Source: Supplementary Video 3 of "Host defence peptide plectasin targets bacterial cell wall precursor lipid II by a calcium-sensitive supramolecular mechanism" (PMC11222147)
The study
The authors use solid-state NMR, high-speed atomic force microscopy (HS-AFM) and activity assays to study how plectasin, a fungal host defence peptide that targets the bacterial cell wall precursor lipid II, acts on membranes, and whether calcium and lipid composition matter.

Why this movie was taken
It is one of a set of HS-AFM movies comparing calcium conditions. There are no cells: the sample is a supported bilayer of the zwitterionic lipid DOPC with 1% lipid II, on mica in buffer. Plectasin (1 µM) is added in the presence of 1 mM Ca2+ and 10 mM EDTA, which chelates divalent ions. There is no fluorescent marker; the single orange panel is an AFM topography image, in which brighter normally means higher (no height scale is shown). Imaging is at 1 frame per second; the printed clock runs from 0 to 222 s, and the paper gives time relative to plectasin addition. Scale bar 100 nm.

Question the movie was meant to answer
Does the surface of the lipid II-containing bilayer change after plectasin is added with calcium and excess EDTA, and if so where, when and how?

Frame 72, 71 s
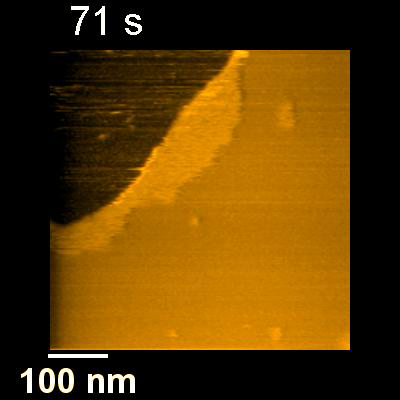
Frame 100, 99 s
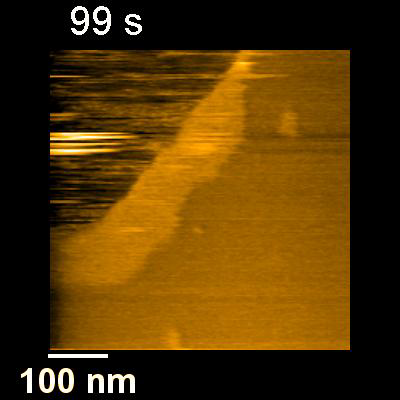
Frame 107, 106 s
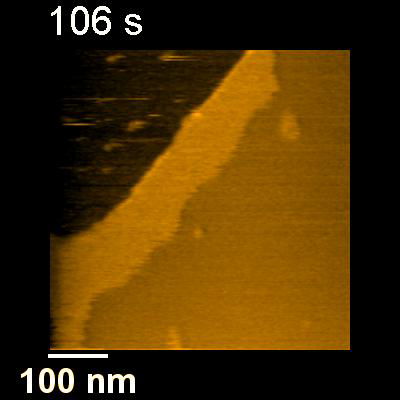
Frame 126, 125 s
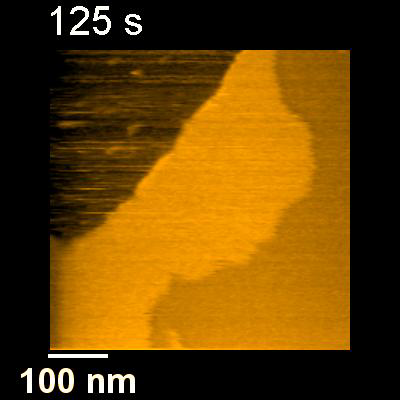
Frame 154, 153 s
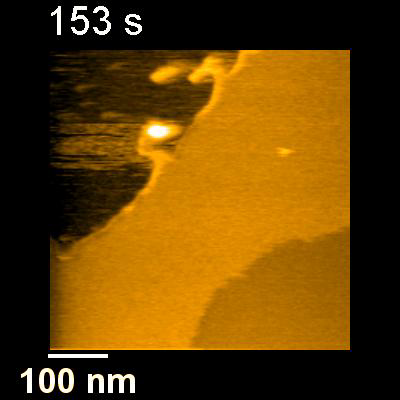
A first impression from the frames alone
With excess EDTA, a uniform raised layer still converts the whole visible lipid II bilayer, with no bare membrane left. Seen: a sharp-fronted layer of uniform height grows from about 25,000 nm² at 71 s to 110,000 nm² at 125 s, and covers all visible bilayer by 198 s. Established: plectasin binds lipid II, and 10 mM EDTA should remove nearly all of 1 mM calcium. Inference: calcium is not required for large-scale reorganisation. Complete conversion is also hard to reconcile with a compact 1:1 plectasin-lipid II carpet. At 1% lipid II there is roughly one target per 70 nm² of leaflet, far more area than one small peptide occupies. A lipid II-limited domain should stop and coexist with bare bilayer. The layer may therefore carry much ordinary lipid, be loosely packed, include peptide not bound to lipid II, or be fed from outside the field.

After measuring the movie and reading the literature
Antibiotic sheet covers membrane despite calcium-removing EDTA
In one movie with excess EDTA present to remove calcium, a layer about 2 nm high spread from a membrane edge until no bare membrane was left in view; the paper already shows this growth, and what the layer is made of remains untested.

What cannot be tested comes first. This EDTA condition has one movie, with no peptide-free or lipid II-free control in EDTA, no labels and no lipid II titration by AFM. Cause and composition are therefore inferred.

Plectasin is a fungal peptide that binds lipid II, a cell-wall precursor. The movie asks whether it still assembles on a DOPC membrane when EDTA holds calcium away. In this 1 of 1 movie a raised layer does spread. A rim sits along the membrane edge from the first seconds and does not grow between 30 and 66 s. Then its area rises from about 25,000 nm² at 71 s to 52,000 at 107 s and 108,000 at 127 s. Growth reached almost 2,900 nm²/s, then slowed. The last bare corner shrank from 31,000 nm² at 154 s to 460 at 193 s and zero at 196 s. The observation is confirmed.

The step is 0.41-0.54 of the bilayer's own height in clean frames. That fits the paper's layer of about 2 nm on a 5 nm bilayer, not a second bilayer. The membrane edge held still while the layer more than doubled.

Of four comparable movies, three show a spreading sheet (V1, V4, V5) and one only islands (V2). None was measured down to zero bare area. V5 comes down to a last hole, V4 looks covered by eye, and V1 stays partly bare after 1,038 s without calcium. So removing calcium permits the sheet but does not guarantee full cover. Two lipid II-free series show no sheet.

That added calcium is not needed for spreading is supported, and not new. Extended Data Fig. 7C shows this movie to 183 s, the text describes the sheet, and the NZ2114 paper says plectasin carpets form at low and high calcium.

What remains is arithmetic. One lipid II per hundred lipids is about one per 70 nm² of leaflet, and a small peptide covers perhaps 5 nm². A compact 1:1 sheet should run out after a few per cent of the area. The paper finds 1:1 for leakage and full coverage by AFM in another lipid; no passage I found reconciles them. An open lattice, peptide without its own lipid II, and lipid II imported from outside all remain possible. V5's nearly isolated patch weakens import but does not exclude it. The reader's argument that a lipid II-limited sheet must stop holds only for compact 1:1 packing.

The late sheet is almost as smooth as bare membrane (0.05 against 0.045 of the step), but earlier it was rougher and overlaps with V1. Texture therefore gives no claim about packing.

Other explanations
On composition: 
1. Open, lipid-rich 1:1 lattice, about 35%. For: the paper calls the calcium-free sheet loosely packed; leakage in DOPC vesicles saturates at 1:1. Against: the late sheet is nearly as smooth as bare bilayer, though the tip may average over 8 nm gaps. 
2. Lipid II-seeded sheet with much peptide not bound to its own lipid II, about 30%. For: complete cover, abundant peptide, cooperative threshold in Fig. 5. Against: the 1:1 leakage result, and the controls in which lipid II is required. 
3. Lipid II drawn in from outside the field, or above its nominal level, about 20%. For: open field, edge origin, acceleration. Against: V5, a patch of about 850 nm with small contacts, converts to a last hole; but it touches other membrane at the frame edge and grows arms, so import is not excluded. 
4. Compact 1:1 sheet from local lipid II only, about 15%. 
On identity: a second lipid bilayer on top, about 3%, because the step ratio is about 0.45, not about 1. EDTA alone, scanning or display, about 5%: a moving sharp boundary argues against scaling, and the lipid II-free controls against scanning, but those had no stated EDTA. Residual calcium: established EDTA chemistry puts free calcium in the nanomolar range; not measured, about 2%.

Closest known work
Nearest: PMC11222147 (source, opened): the same movie and growth, plotted to 183 s. Left as new: only the measured end point at about 196 s, the stall and acceleration, and the mass-balance question. 
PMC13139365 (NZ2114 paper, opened in part): states that plectasin forms large carpet-like assemblies at both low and high calcium, more disordered at low calcium; its own AFM used DOPC/DOPG with 1% lipid II. Same conclusion about calcium; the passages read do not treat coverage. 
PMC9365693 (teixobactin, opened in part): 1% lipid II, fibrils that merge into sheets and displace phospholipid, height 0.8 nm; the passages read show no full conversion. 
PMC5958116 (defensin-phospholipid carpet crystal, abstract only): a defensin carpet containing ordinary phospholipid; different target.

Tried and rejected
Global multi-Otsu segmentation failed on shading; discarded. The joint plane-plus-step fit is good to about 139 s. The first late-frame tracker lost the front; replaced. V1 coverage in a check was spoiled by tilt; redone in a check on x<200 only, with a poor contour at 0 s. V2 cover (0.08 at 340-435 s, 0.21 at 865 s) includes streaks, has a bad value at 310 s, starts at 300 s and shows no gap edge, so it is not a matched comparison with EDTA; my earlier claim that EDTA gives more cover than calcium is withdrawn. V5 hole areas are uneven (225,000 then 244,000 nm² at 298-308 s) before falling to 5,400 at 348 s, and the 358 s value is wrong; V5 multi-Otsu at 360 s is also wrong. Smoother sheet in EDTA than in V1: not held. At mid-growth the two overlap (0.061-0.078 here, 0.076-0.098 in V1 up to 800 s); only V1 after 900 s is clearly rougher (0.13-0.17), a time not filmed here. A trigger at the 67-70 s interruption could not be tested in one movie. Growth into the gap after about 150 s was not analysed.

